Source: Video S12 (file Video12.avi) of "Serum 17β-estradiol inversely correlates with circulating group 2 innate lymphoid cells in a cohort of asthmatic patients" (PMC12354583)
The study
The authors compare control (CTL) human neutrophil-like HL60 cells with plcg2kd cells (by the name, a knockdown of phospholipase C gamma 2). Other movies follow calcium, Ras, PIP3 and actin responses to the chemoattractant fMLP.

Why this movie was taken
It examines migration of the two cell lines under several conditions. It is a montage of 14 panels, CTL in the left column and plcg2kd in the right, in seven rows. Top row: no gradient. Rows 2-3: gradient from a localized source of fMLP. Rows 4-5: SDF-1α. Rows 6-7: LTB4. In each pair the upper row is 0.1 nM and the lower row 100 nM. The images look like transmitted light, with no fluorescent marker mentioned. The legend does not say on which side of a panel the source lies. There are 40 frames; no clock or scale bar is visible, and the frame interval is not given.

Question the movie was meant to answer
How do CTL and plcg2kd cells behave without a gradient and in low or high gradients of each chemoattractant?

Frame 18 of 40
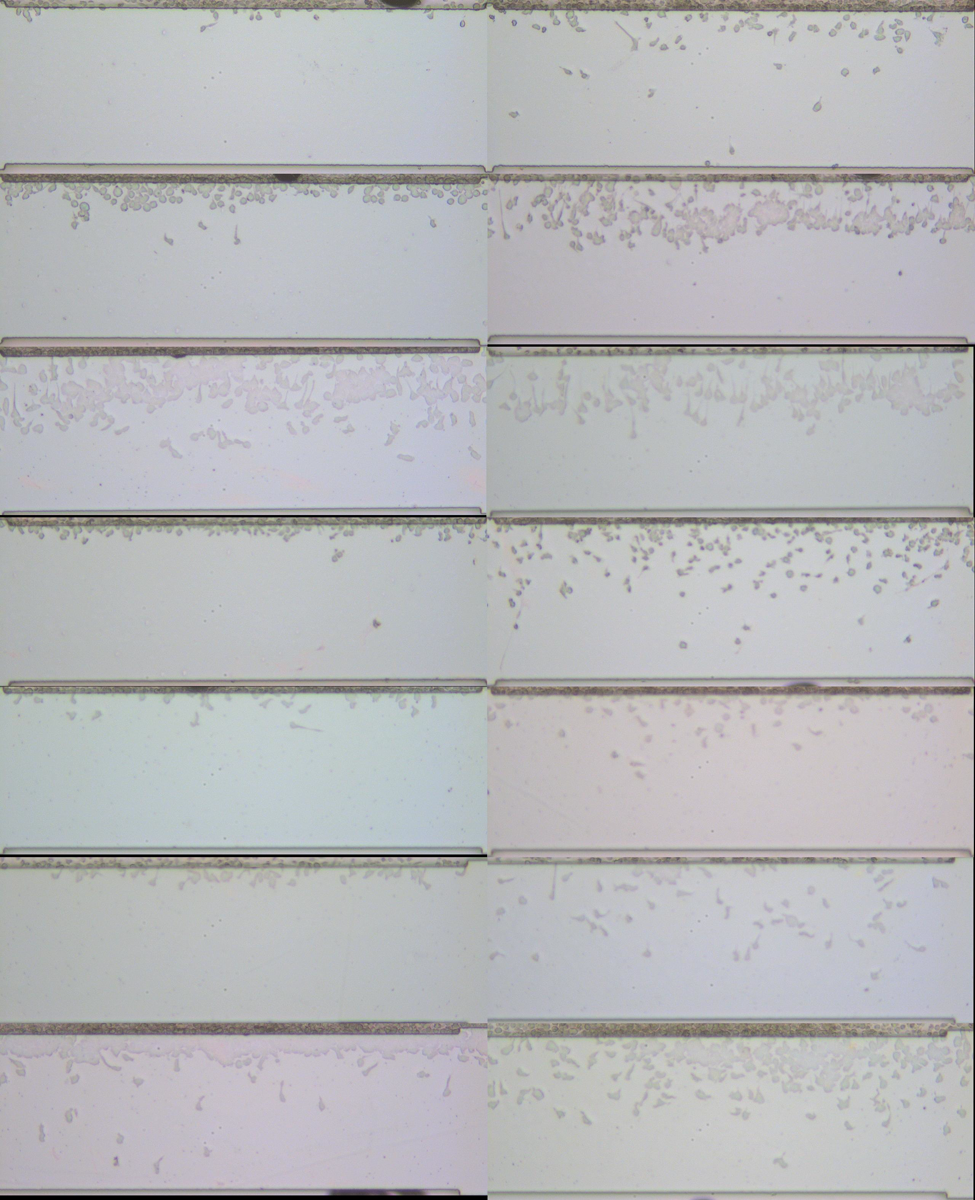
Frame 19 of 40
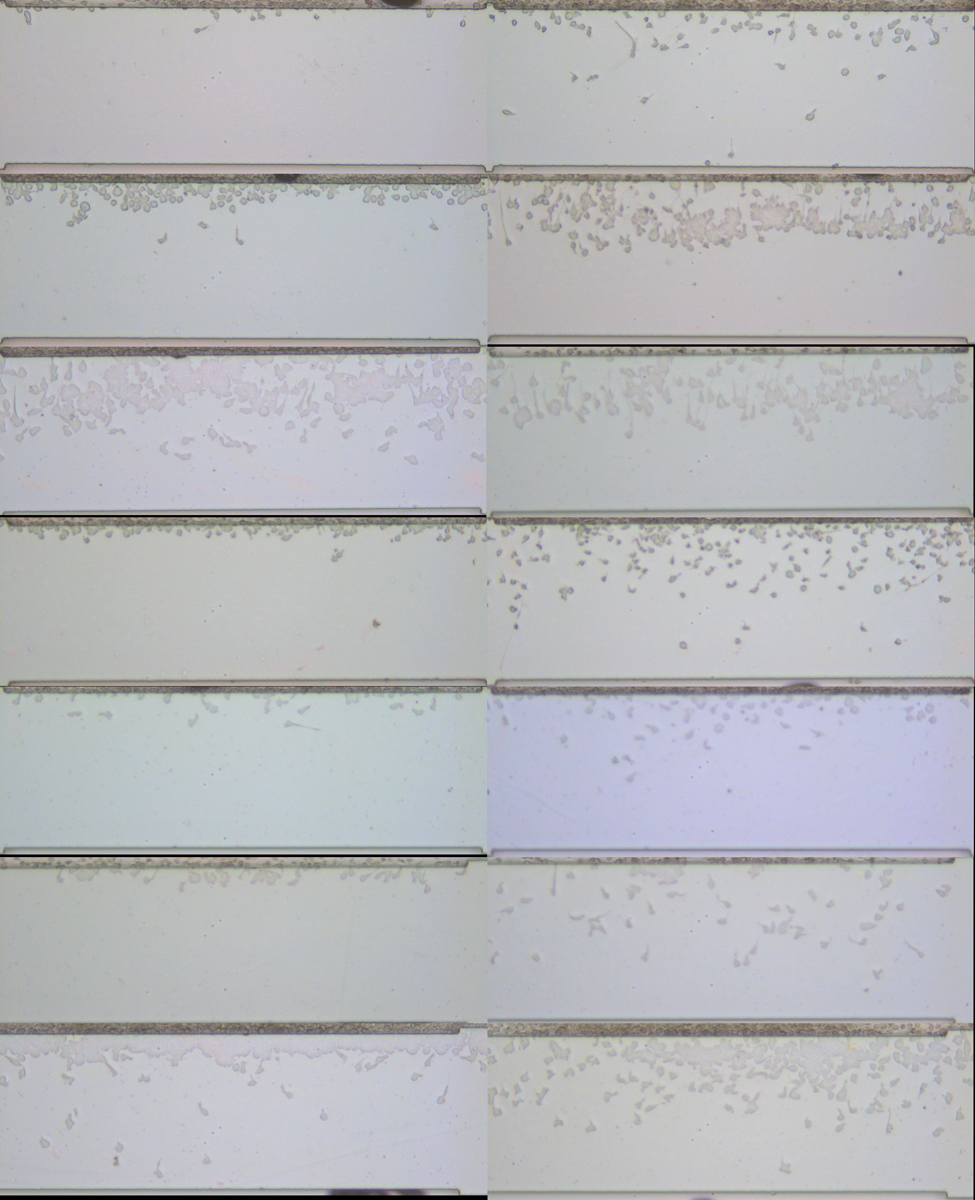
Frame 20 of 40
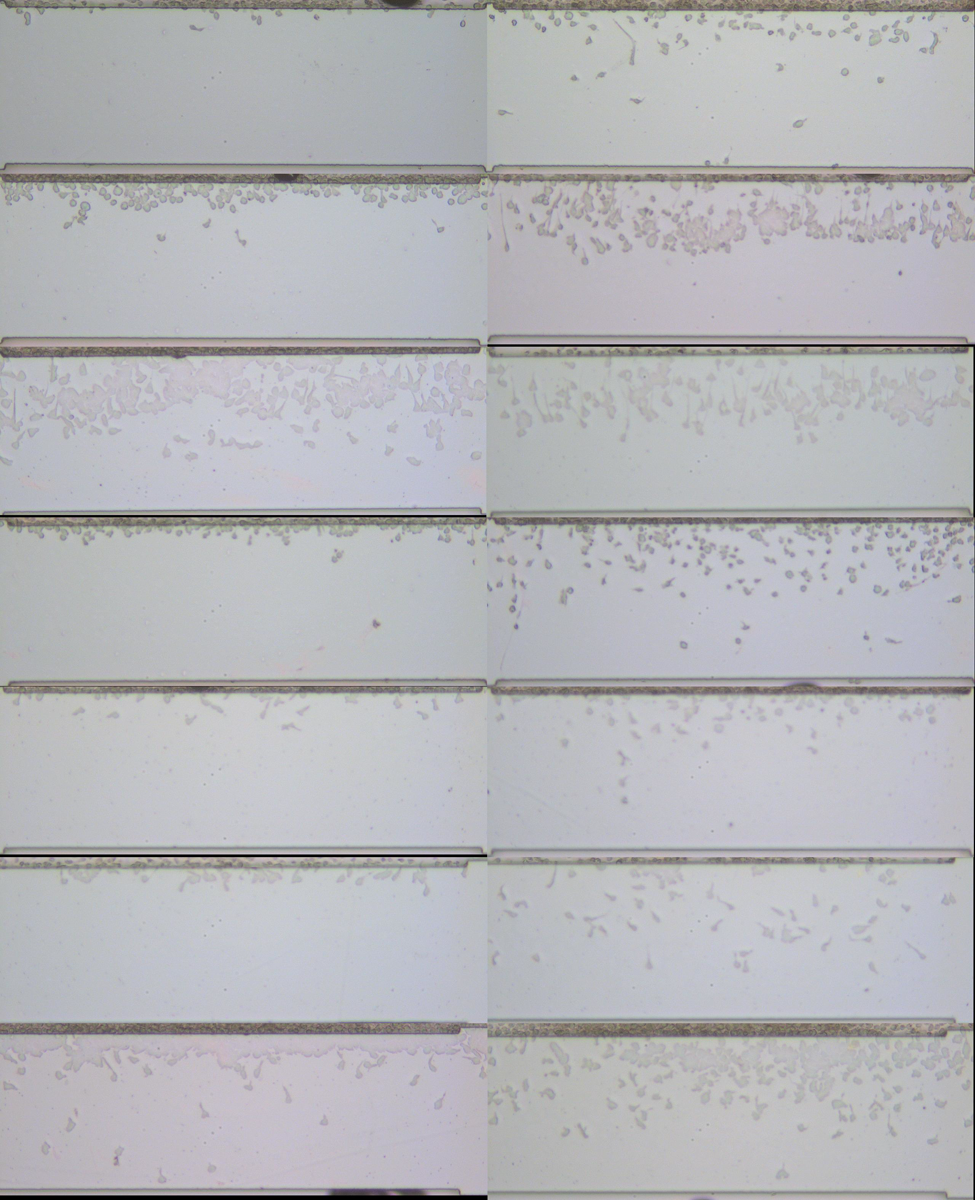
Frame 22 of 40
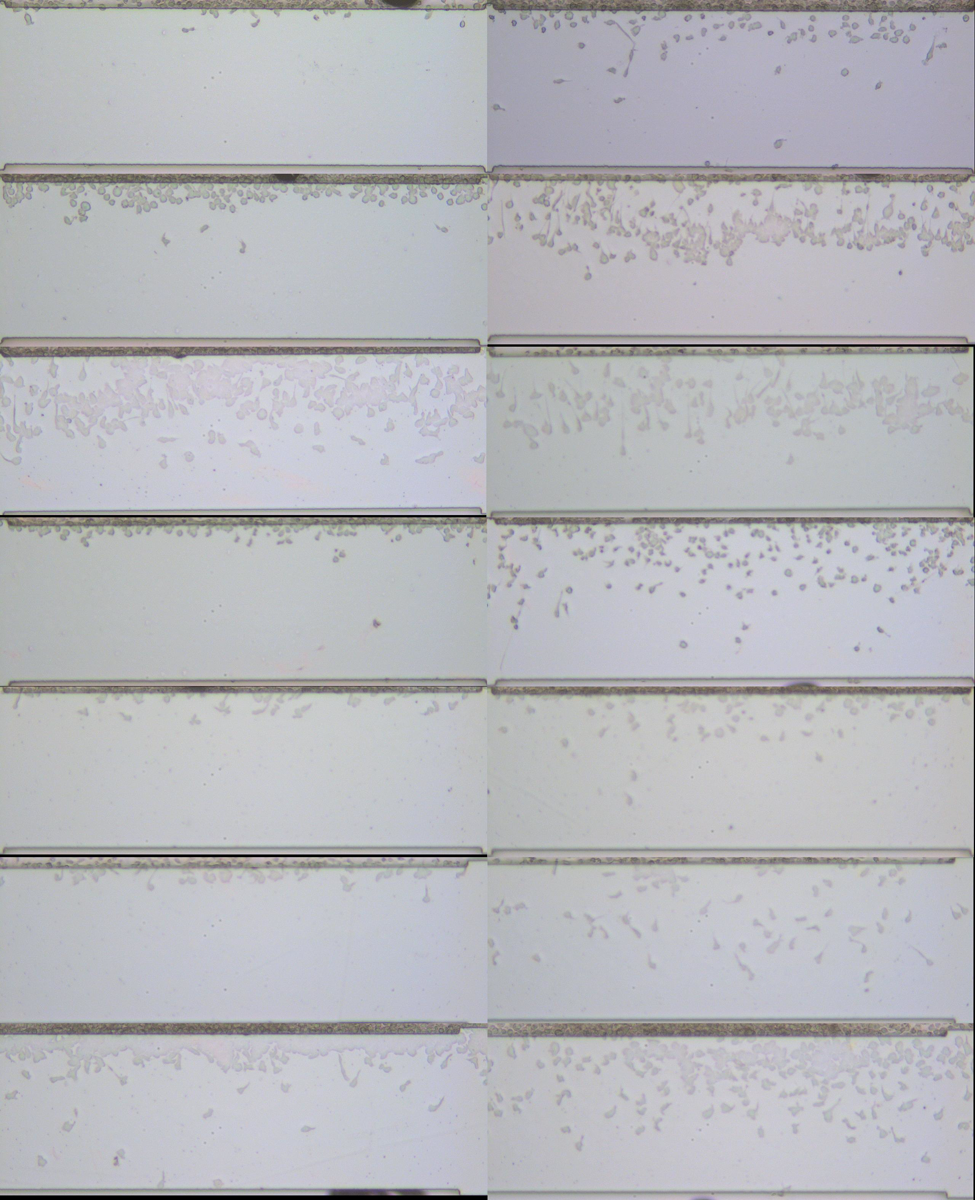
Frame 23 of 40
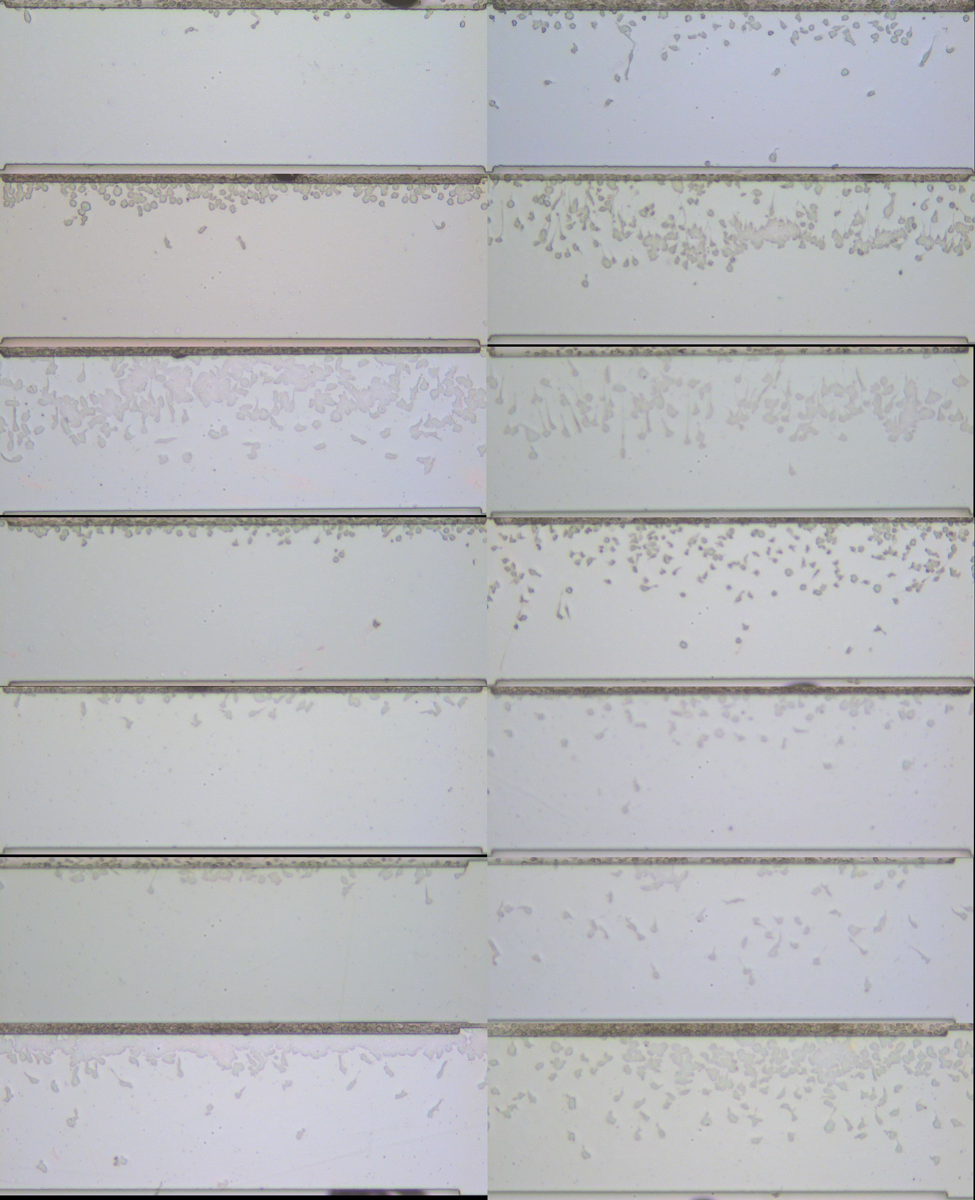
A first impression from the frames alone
In strong fMLP, control leaders slow before the far edge and followers catch up, while PLCγ2-deficient cells pass through that zone. CTL leaders are already well past mid-floor around frames 16-20 but gain little by frame 40, while the bulk behind keeps coming and closes the gap, so the population compacts. plcg2kd leaders start later, go past that zone, reach the far edge and leave the inner floor sparser (frames 28-40). A simple speed difference would not make early CTL leaders stall. Strong receptor occupancy can blunt gradient reading, and calcium has been linked to neutrophil arrest. I infer that PLCγ2 may help cells stop at high attractant concentration, a stop-signal role separate from suppressing responses to weak cues. Crowding and different chamber gradients are alternatives.

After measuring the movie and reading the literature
Control cells lose their way near strong attractant
On the one strong-fMLP floor filmed for each line, many control neutrophil-like cells that reached the outer part kept crawling but wandered sideways or backward, while most PLCγ2-depleted cells went straight on toward the source edge; why is untested.

The cause of this difference cannot be tested here: there is one terrace per line and condition, no concentration tracer, no rescue, and the source's Figure 6 could not be opened. What follows is a description of two terraces.

Both lines cross a thin floor toward 100 nM fMLP. The control front advances about 3.9 px per frame until frame 20 and 0.8 afterward; the PLCγ2-depleted front makes about 5.3 in frames 20-32 and reaches the far edge. Occupancy profiles without tracking agree. Followers close on the control leaders, but the whole population does not compact.

The stall is mostly not a stop. Outer control cells crawl at 3.0 px per frame, about as fast as inner ones, while outward bias falls from 0.71 to 0.22; depleted cells there have a bias of 0.86 and a speed of 5.1. Of tracks crossing y=80, 7 of 16 control and 1 of 40 depleted then lose outward progress; path speed in controls also drops by about a fifth. So many, not all, control cells are affected. One leading control cell turns about 90° in open space at frame 12. The contrast holds in all 16 tracker settings with enough control steps. Physical crowding is rejected, since isolated control cells are no better directed.

Loss of gradient reading by receptor saturation or desensitization fits best, at about 45%. Inner control cells stay directed, and control cells in LTB4 keep their bias in the outer zone. Against it, control outer bias changes with time (0.51, -0.02, 0.14, 0.34), which suits a changing gradient, and the LTB4 comparison is 23 tracks, with some outward slowing too. Depleted cells hold no advantage in LTB4 (0.52 vs 0.72). Unequal chamber gradients or clonal differences remain serious rivals. A PLCγ2 'stop signal' is not shown; 'loss of steering' describes what is seen.

The listed article is unrelated; the real source is PMC12354650. Its text says both lines chemotax similarly at 100 nM, from 10-minute tracks. Early inner-floor behaviour is indeed alike; the late outer-floor difference is not described in the passages read. The same paper cites plcγ2-null mouse neutrophils as improved at 100 nM and impaired at 300 nM fMLP, and a review describes FPR1 internalization arresting neutrophils in gradients. What is left as new is the position-resolved loss of steering, seen on one terrace and worth a replicate with tracer and rescue.

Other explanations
1) Different or time-varying real gradients in the two chambers (about 30%). For: one terrace each, no tracer, CTL outer CI changes over time (0.51, -0.02, 0.14, 0.34). Against: inner CTL cells remain directed throughout, so the gradient would have to be flat only in its outer part.
2) Clone or differentiation difference not specific to PLCγ2, e.g. FPR1 level or adhesion (about 15%). For: plcg2kd outer cells are faster (5.14 vs 3.00 px/frame); one knockdown line. Against: early inner-floor speed and CI are alike (3.06/0.79 vs 3.07/0.84, frames 2-13).
3) Cue altered by the dense CTL population, by consumption or a relayed signal (about 7%). For: 21% of outer CTL steps point away; CTL density is higher. Against: one early isolated leader already turned sideways at frame 12 (one cell).
4) Physical crowding (about 2%). Against: CTL CI is 0.07 when isolated and 0.18 with nobody ahead, vs 0.29 at high density.
5) Tracking, drift or focus artefact (about 1%). Against: track-free fronts, raw frames and tracker settings agree. The tracker does find directed outer motion elsewhere: plcg2kd in both fMLP doses, both lines in 100 nM LTB4.

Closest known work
Nearest opened: PMC12354650 (source, opened). Same movie; reports similar chemotaxis at 100 nM; also cites Jakus 2009 for plcγ2-/- mouse neutrophils improved in 100 nM and impaired in 300 nM fMLP gradients. Left as new: loss of outward bias in outer-floor CTL cells with motility largely kept, and its absence in plcg2kd, on one terrace each.
PMC2699137 (Jakus 2009; tried, not available): same direction of effect as cited; whether it resolves position or turning is unknown.
PMC9038224 (opened in part): review of GRK2 desensitization stopping swarming neutrophils (with only minor effect on FPRs) and TRPM2-linked FPR1 internalization arresting neutrophils in gradients. Same kind of self-limit; arrest rather than turning, not PLCγ2.
PMC9630474 (opened in part): CAPRI loss improves low-dose and impairs high-dose chemotaxis; opposite to what is seen here if 100 nM counts as high.
PMC8399494 (opened in part): human neutrophils in 10-1000 nM fMLP; drifting index lower at 100 and 1000 nM than 10 nM, speed and displacement highest at 100 nM.
PMC4422560 (opened in part): speed and direction are separable in gradients of an fMLF analogue.
PMC8639426 (tried, not available). Xu 2023 J Leukoc Biol (not found): cited for impaired plcg2kd chemotaxis at saturating dose.

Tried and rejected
Watershed tracking mostly followed static specks and was discarded. Three blob-tracking runs (9, 11, 13) used a wrongly computed noise threshold and found nothing in most panels; they are not evidence. The corrected tracker (17), checked on overlays, is used. Complete arrest was rejected (outer CTL speed about 3 px/frame), though path speed falls about a fifth after y=80. Crowding was tested and rejected. Whole-population compaction was rejected. A general plcg2kd advantage at 100 nM was not seen: in LTB4 plcg2kd outer CI is 0.52 (59 tracks) vs 0.72 for CTL (23 tracks), and 7 of 14 plcg2kd tracks lose outward progress after y=60. plcg2kd in 0.1 nM fMLP also slows outward after y=70 (3.73 to 2.61, n=37). Fixed position-dependent loss alone was not supported, since CTL outer CI changes with time.

